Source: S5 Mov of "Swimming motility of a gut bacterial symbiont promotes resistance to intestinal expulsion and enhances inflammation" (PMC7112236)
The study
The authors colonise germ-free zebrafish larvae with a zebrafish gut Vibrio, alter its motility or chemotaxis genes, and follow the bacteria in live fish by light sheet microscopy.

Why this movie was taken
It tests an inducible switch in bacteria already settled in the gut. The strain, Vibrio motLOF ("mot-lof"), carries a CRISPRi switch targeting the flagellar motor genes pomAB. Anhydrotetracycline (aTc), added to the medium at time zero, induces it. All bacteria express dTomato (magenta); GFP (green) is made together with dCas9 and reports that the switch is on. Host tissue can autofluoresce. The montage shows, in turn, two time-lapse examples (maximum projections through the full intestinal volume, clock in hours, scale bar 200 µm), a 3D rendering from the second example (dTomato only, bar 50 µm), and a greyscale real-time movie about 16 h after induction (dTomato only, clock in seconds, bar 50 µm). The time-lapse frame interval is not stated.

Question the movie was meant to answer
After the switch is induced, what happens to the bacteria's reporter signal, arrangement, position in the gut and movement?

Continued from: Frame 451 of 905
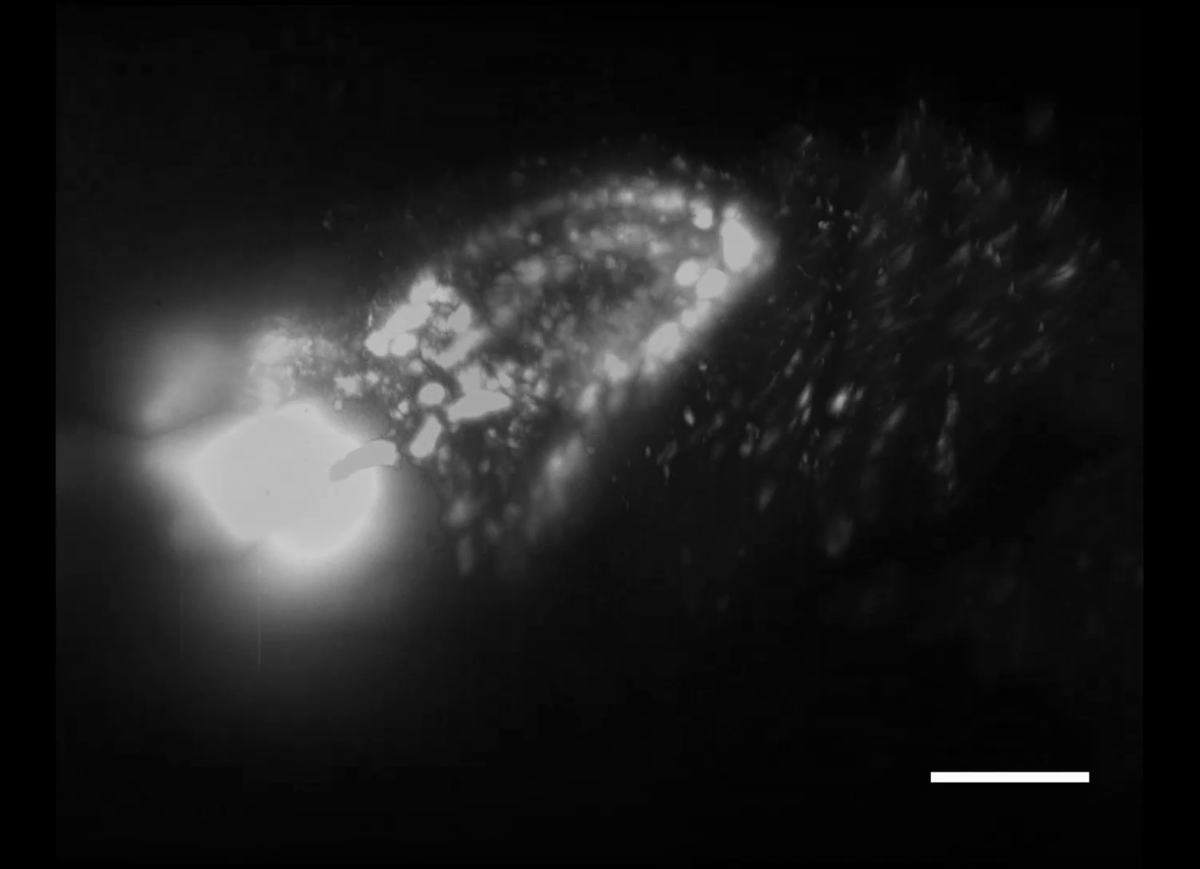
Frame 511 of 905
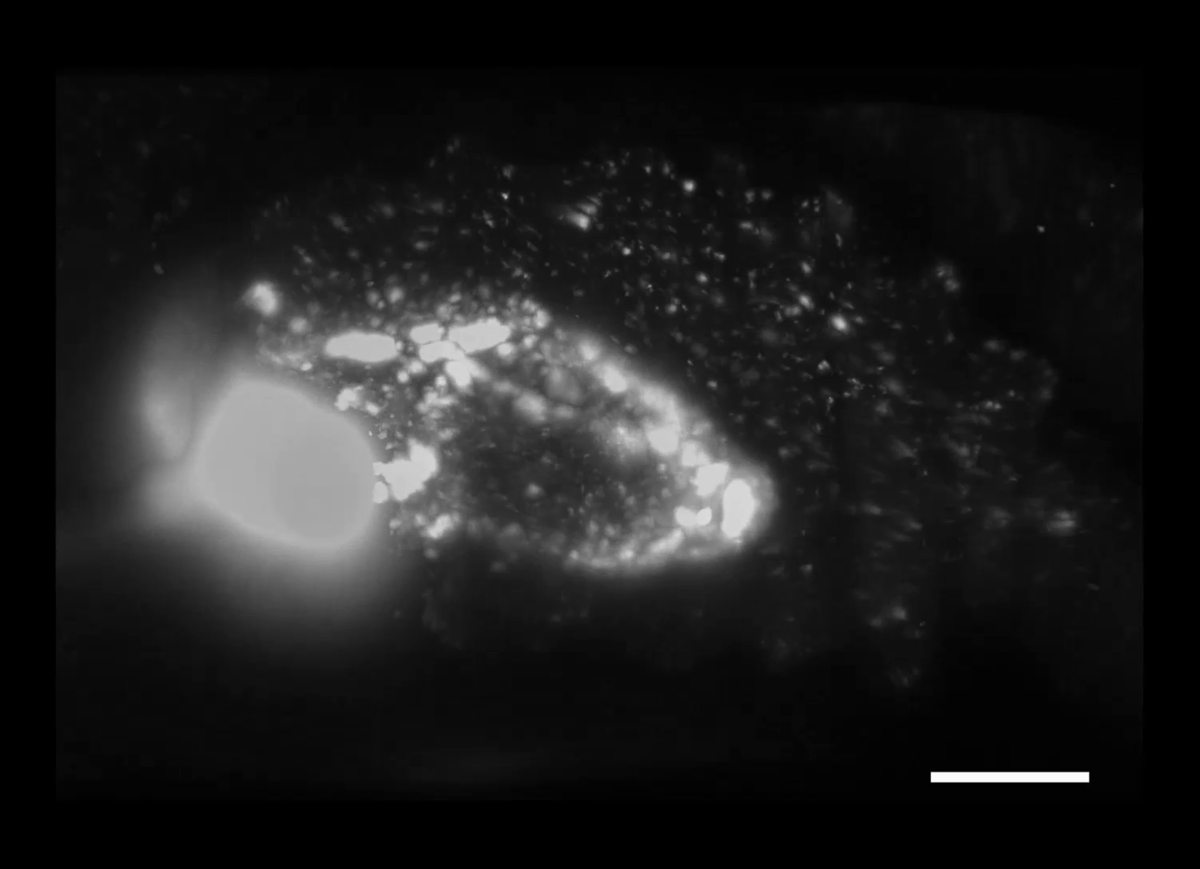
The community is still held at one time point. The rendering of the second fish keeps turning, so nothing here reports growth, clumping or swimming.

The new angles refine how the non-dispersed Vibrio are packed. Bright clumps stay gathered at the vent-facing tip and the front end from every side. The margin between them looks broken on one side near edge-on, then reads as a loop around a dim interior as the face comes back into view. An open cup or incomplete ring fits this better than a sealed shell. Bacteria binding to the surface of mucus or debris, or clumps folded together by gut contractions, could produce it.

Fine specks spread along one flank and beyond the tip but are sparse on the opposite flank. The aggregate therefore probably lies toward one gut wall, leaving the dispersed cells the remaining lumen. A clump about 20 µm long that overlapped the smooth front mass now appears clear of it, so apparent contact between them partly reflects projection.

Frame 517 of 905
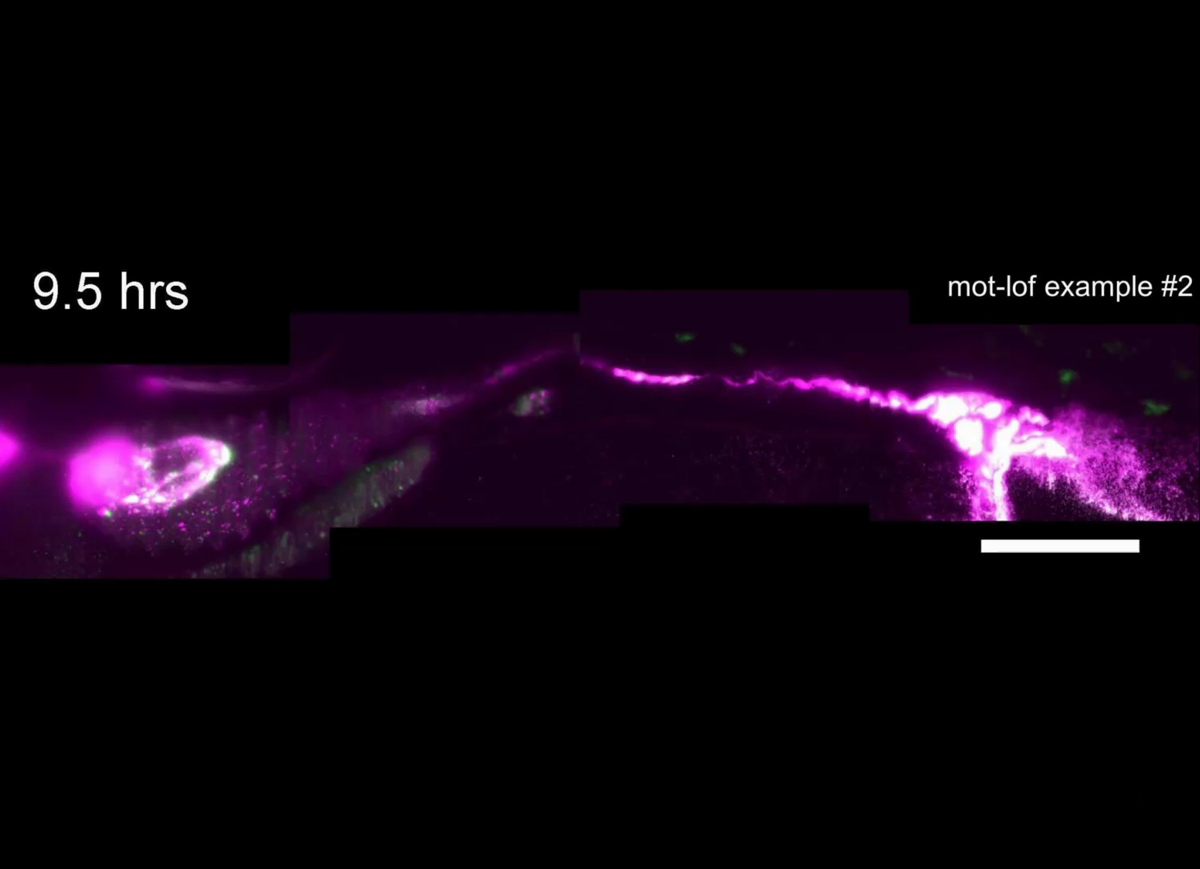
The community has not advanced: the clock again reads 9.5 h, so the return from the bulb rendering to the second fish's whole gut is a change of view, not a response.

The wider view shows two fates of this population side by side. In the bulb, the open, GFP-rimmed aggregate remains with dispersed dTomato-positive specks around it. Behind it the midgut is nearly empty, whereas a wavy, beaded dTomato strand about 400 µm long lines the posterior gut and widens into lobed masses near the vent. That shape fits cohesive bacteria moulded by a narrow, contracting lumen.

Beyond the masses, branches and a speckled cloud are probably bacteria leaving or already outside the vent, as a similar cloud lies there in the wild-type fish, but the gut's edge is not marked and host signal could contribute. GFP in the strand is patchier than in the bulb aggregate, so the displaced cells are not all clearly induced; gut flow may carry uninduced neighbours too.

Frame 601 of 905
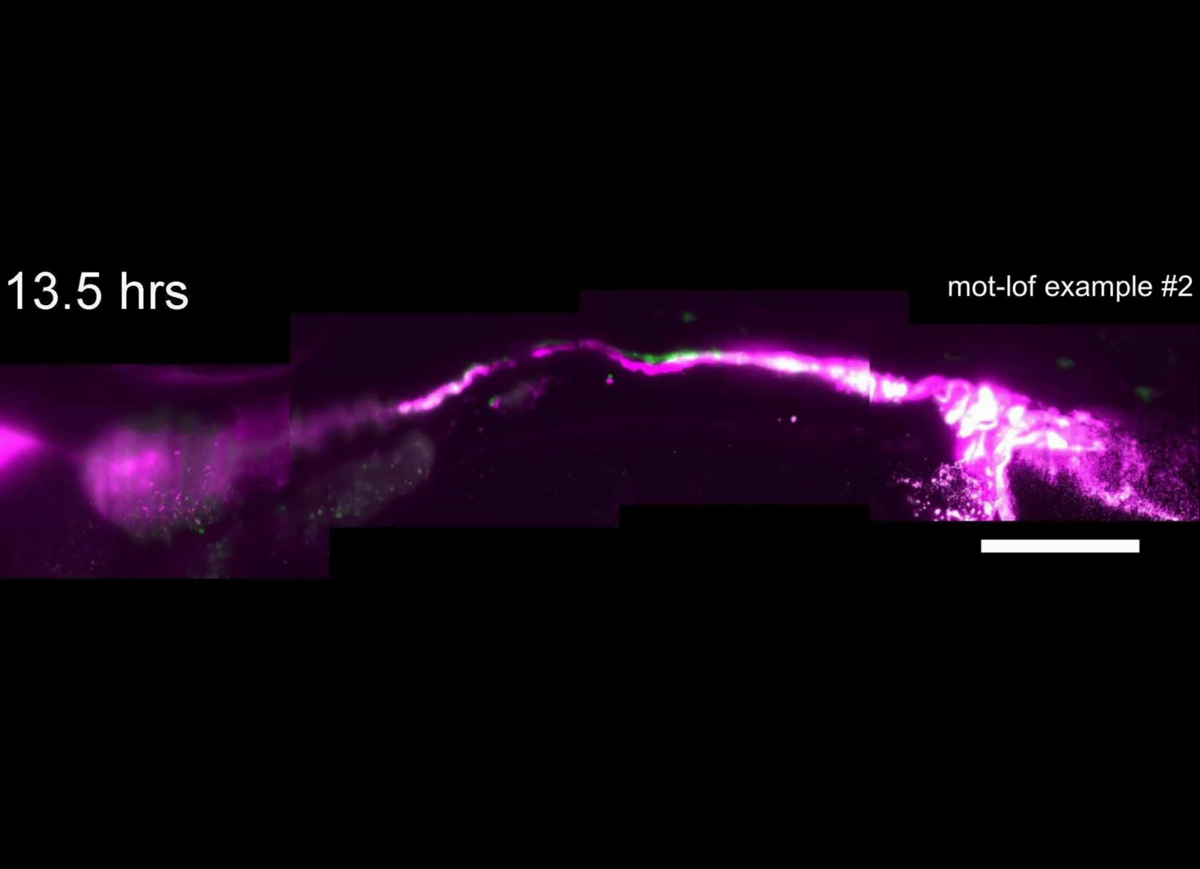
The gut is now expelling the induced aggregate from the bulb as a cohesive plug. By 10 h the bulb aggregate is gone and a compact mass positive for both dTomato and GFP, almost certainly the same one, lies about 220 µm farther down, where the bulb narrows into the midgut. It is about 330 µm from its start by 10.5 h, slips back slightly toward the head over the next hour while lengthening, then advances again by 12 h, trailing a thin tail. By 13 h a thick GFP-positive mass fills the posterior midgut, and by 13.5 h it has probably joined the strand leading into the vent masses. This stop-and-go movement, with a reversal, fits intermittent contractions that push both ways.

The smooth front mass stays behind at first, confirming it is now a separate body, then becomes diffuse from 12.5 h. Bulb specks persist to 12 h, some GFP-positive from 10 h, then thin out, so my "uninduced" label for the dispersed cells holds only for earlier times. The plug leaves while these loose cells stay, so cohesion may make the bacteria easier to carry away.

A larger speckled cloud beside the vent masses from 11.5 h may be expelled bacteria. The GFP edge beside the midgut strand probably reflects gut movement between channel exposures, not a separate population.

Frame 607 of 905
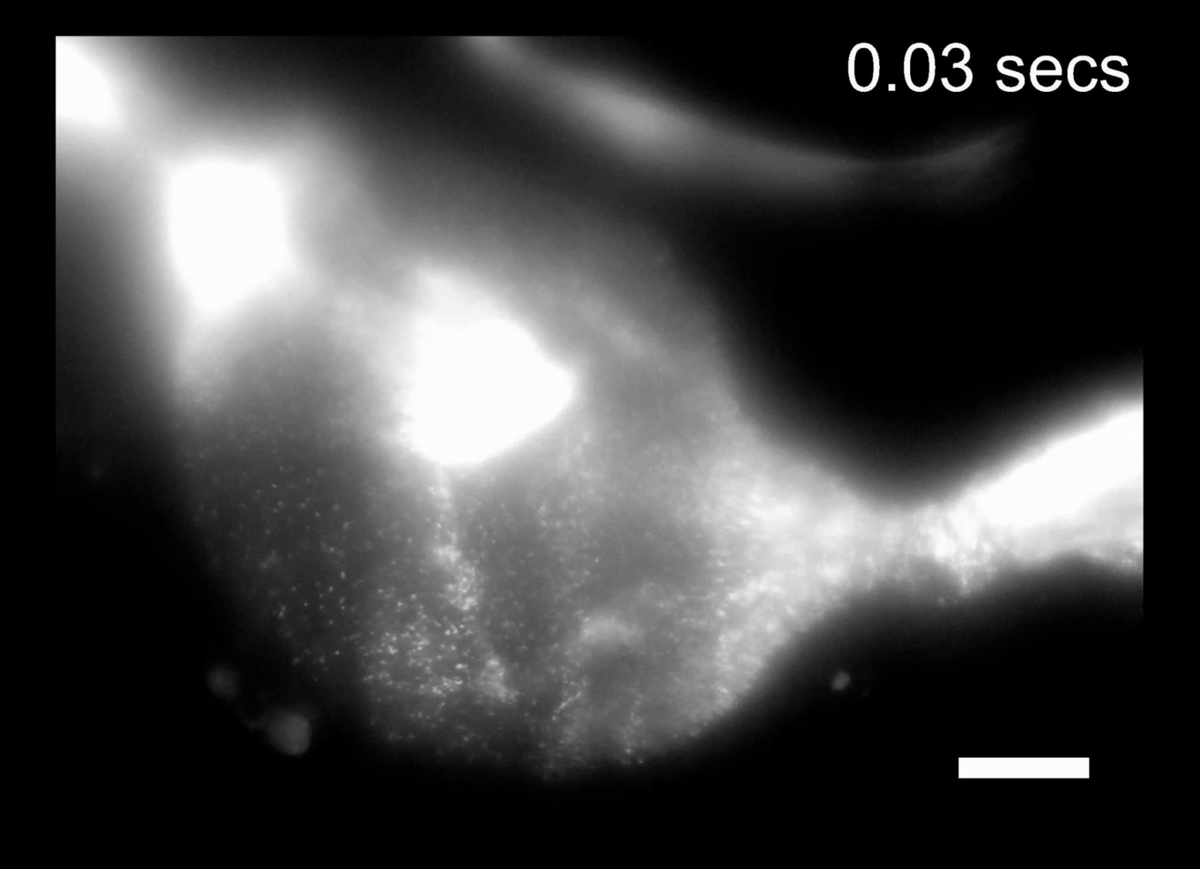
The movie now turns to swimming, the function the switch targets, by viewing dTomato-labelled Vibrio in a bulb in real time about 16 h after induction. At 0.03 s the community is mixed. Two saturated masses, roughly 50 and 70 µm across, occupy the front and middle of the bulb, and bright material fills the midgut beyond its narrow entrance. Fine specks, probably single cells or small groups, gather along the ventral lumen and toward that entrance. Dispersed bacteria therefore persist late in the response, although their induction is unknown without GFP. The front mass sits where wild-type Vibrio pack into a dense motile mass, so it could hold residual swimmers or packed non-swimmers; saturation hides which.

Motility cannot be judged yet. At tens of micrometres per second, typical of swimming Vibrio, a cell would move only a micrometre or so between exposures. Independent paths would indicate swimming, while shared drift would indicate gut flow.

The fish is not identified. If it is the second one, the bulb has gained packed material since 13.5 h, by regrowth or backward mixing.

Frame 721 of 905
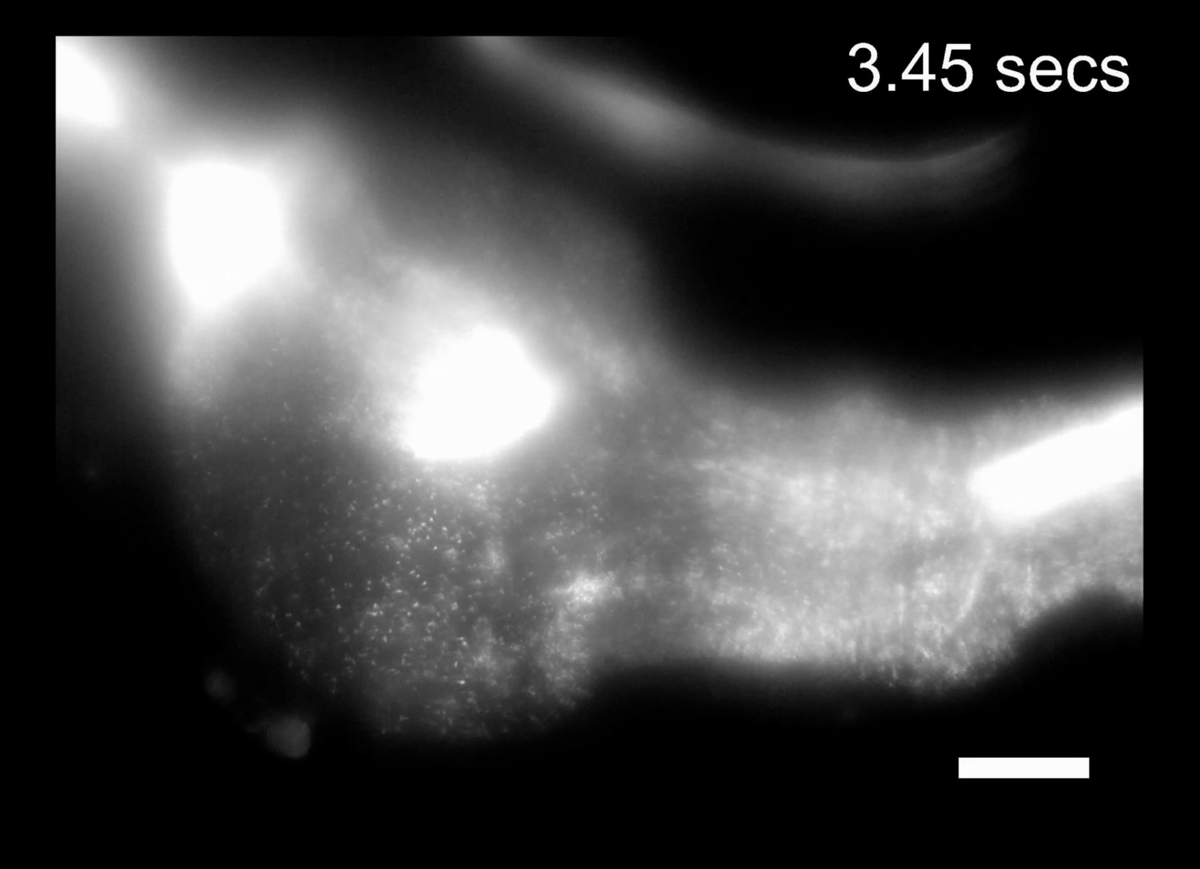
The gut is reshaping its contents through a contraction that shifts toward the head, and the loose Vibrio are carried the opposite way as passive cargo. The tight junction between bulb and midgut relaxes steadily over 3.4 s, widening from roughly 40 to 100 µm, while the rear wall of the bulb draws inward, most obviously ventrally. The narrow "entrance" I described was therefore a transient contraction, not fixed anatomy. In other zebrafish larvae, contractions of the anterior intestine travel mostly toward the head (PMC11611181).

Fine specks stream through the opening junction toward the vent at about 50 µm/s, slowing to about 25 µm/s by 3.4 s. The relaxing midgut probably draws in fluid that the narrowing rear bulb displaces, so a headward wave can still feed bacteria out of the bulb. A line of specks beneath the middle aggregate breaks up meanwhile, probably as a wall fold or mucus strand shifts.

The packed bacteria respond as cohesive bodies and resist this stream. The midgut mass barely moves as the lumen opens around it, the middle bulb aggregate loses its pointed tip and rounds up, probably from deformation or rotation, and the front mass stays put.

Neighbouring specks keep their arrangement as they move, so flow dominates and independent swimming is not evident.

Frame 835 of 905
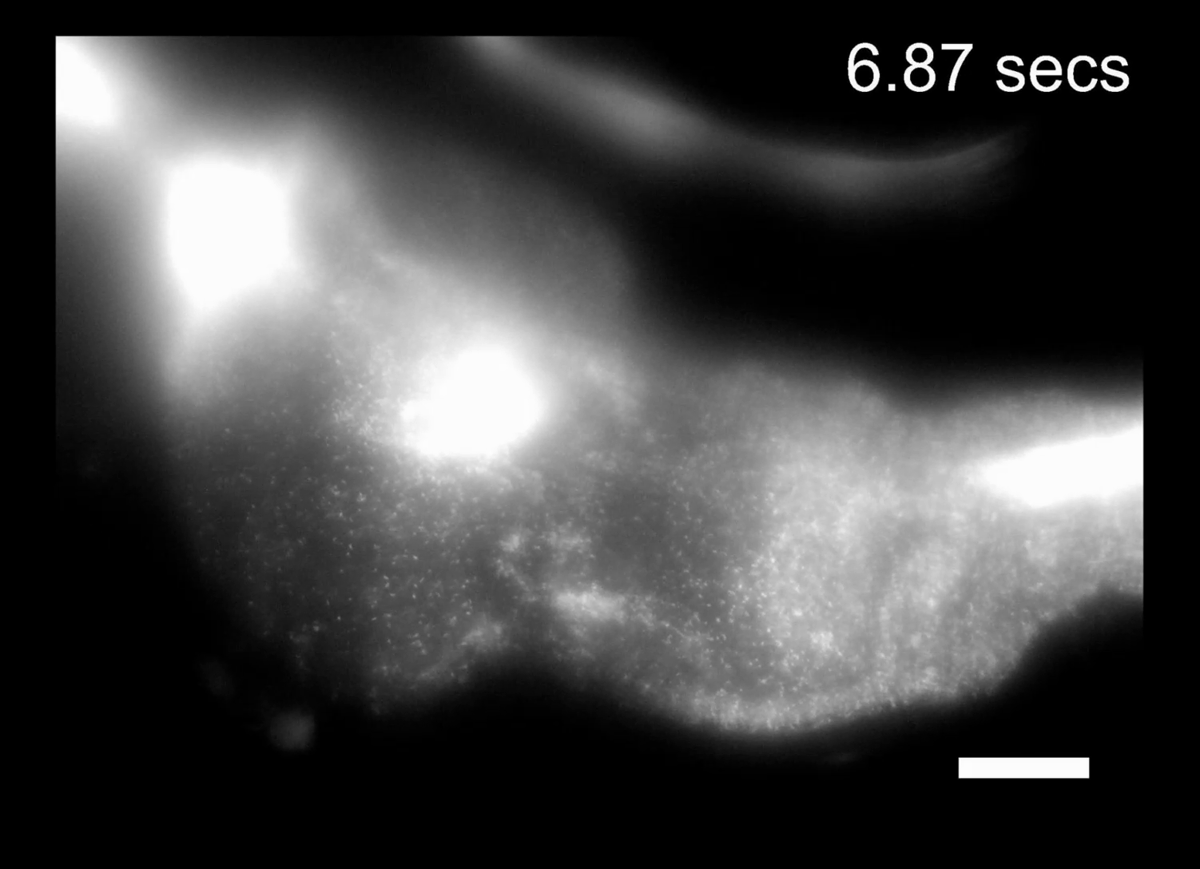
The contraction keeps travelling toward the head, and the dispersed Vibrio move with the gut and its fluid. The ventral inward fold shifts about 35 µm from the junction into the rear of the bulb, while the anterior midgut behind it relaxes from roughly 110 to 130 µm wide. Most of this happens before about 5.7 s, then the wall nearly settles, as expected when a muscle wave passes.

The stream entering the midgut turns from vent-ward to ventral at about 20 µm/s as the lumen fills out, then falls to a few micrometres per second by 6 s. Bacteria end up as a field of separate specks and a band along the ventral wall. A small midgut clump drifts only slowly, and a looped chain of clumps persists at the junction, probably held by mucus or a wall fold. The large masses barely shift, so this stroke moves loose cells without expelling packed ones.

Specks beneath the middle aggregate in the bulb can be followed through this interval. They travel at about 4 µm/s, and almost none departs from its neighbours by more than 10 µm/s. That fits lost motility in most visible cells, although very fast or out-of-focus swimmers would escape such following.

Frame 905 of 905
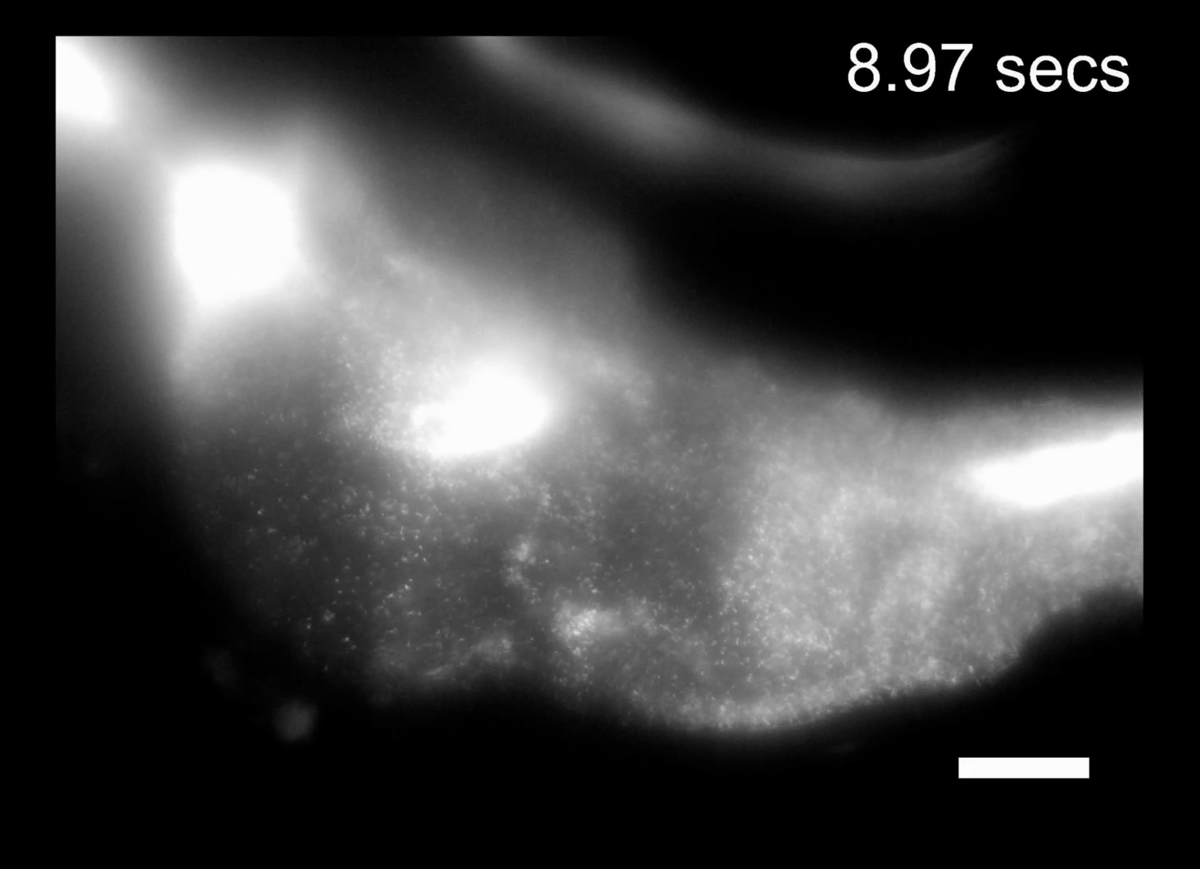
The gut wall is close to rest, and the dispersed Vibrio behave like suspended particles rather than a swimming population. Specks in the anterior midgut keep a fairly sharp forward edge for 2.1 s as they creep headward at a few micrometres per second, while those in the bulb drift toward the vent at about 4 µm/s, reaching about 9 µm/s late on. Neighbours move in parallel, and no followed speck departs from its local flow by more than 10 µm/s. In the study's own real-time movies, swimming Vibrio without chemotaxis rearrange strongly within a quarter of a second, whereas nonmotile Vibrio keep their pattern; these bacteria resemble the nonmotile ones. This makes widespread motility loss likely, although a few fast or out-of-focus swimmers could be missed and this movie has no pre-induction real-time sequence.

Residual gut movement still rearranges the contents gently. The rear wall of the bulb relaxes outward by several micrometres. The looped chain at the junction opens into a single strand as its attached clump sinks several micrometres, probably as a fold relaxes or mucus shifts. The packed masses move only a few micrometres.

Together, the sequences show reporter induction, clumping and intermittent displacement toward the vent, although dispersed cells persist. Lost propulsion is the likely cause, but movement and GFP were never measured in the same cells.

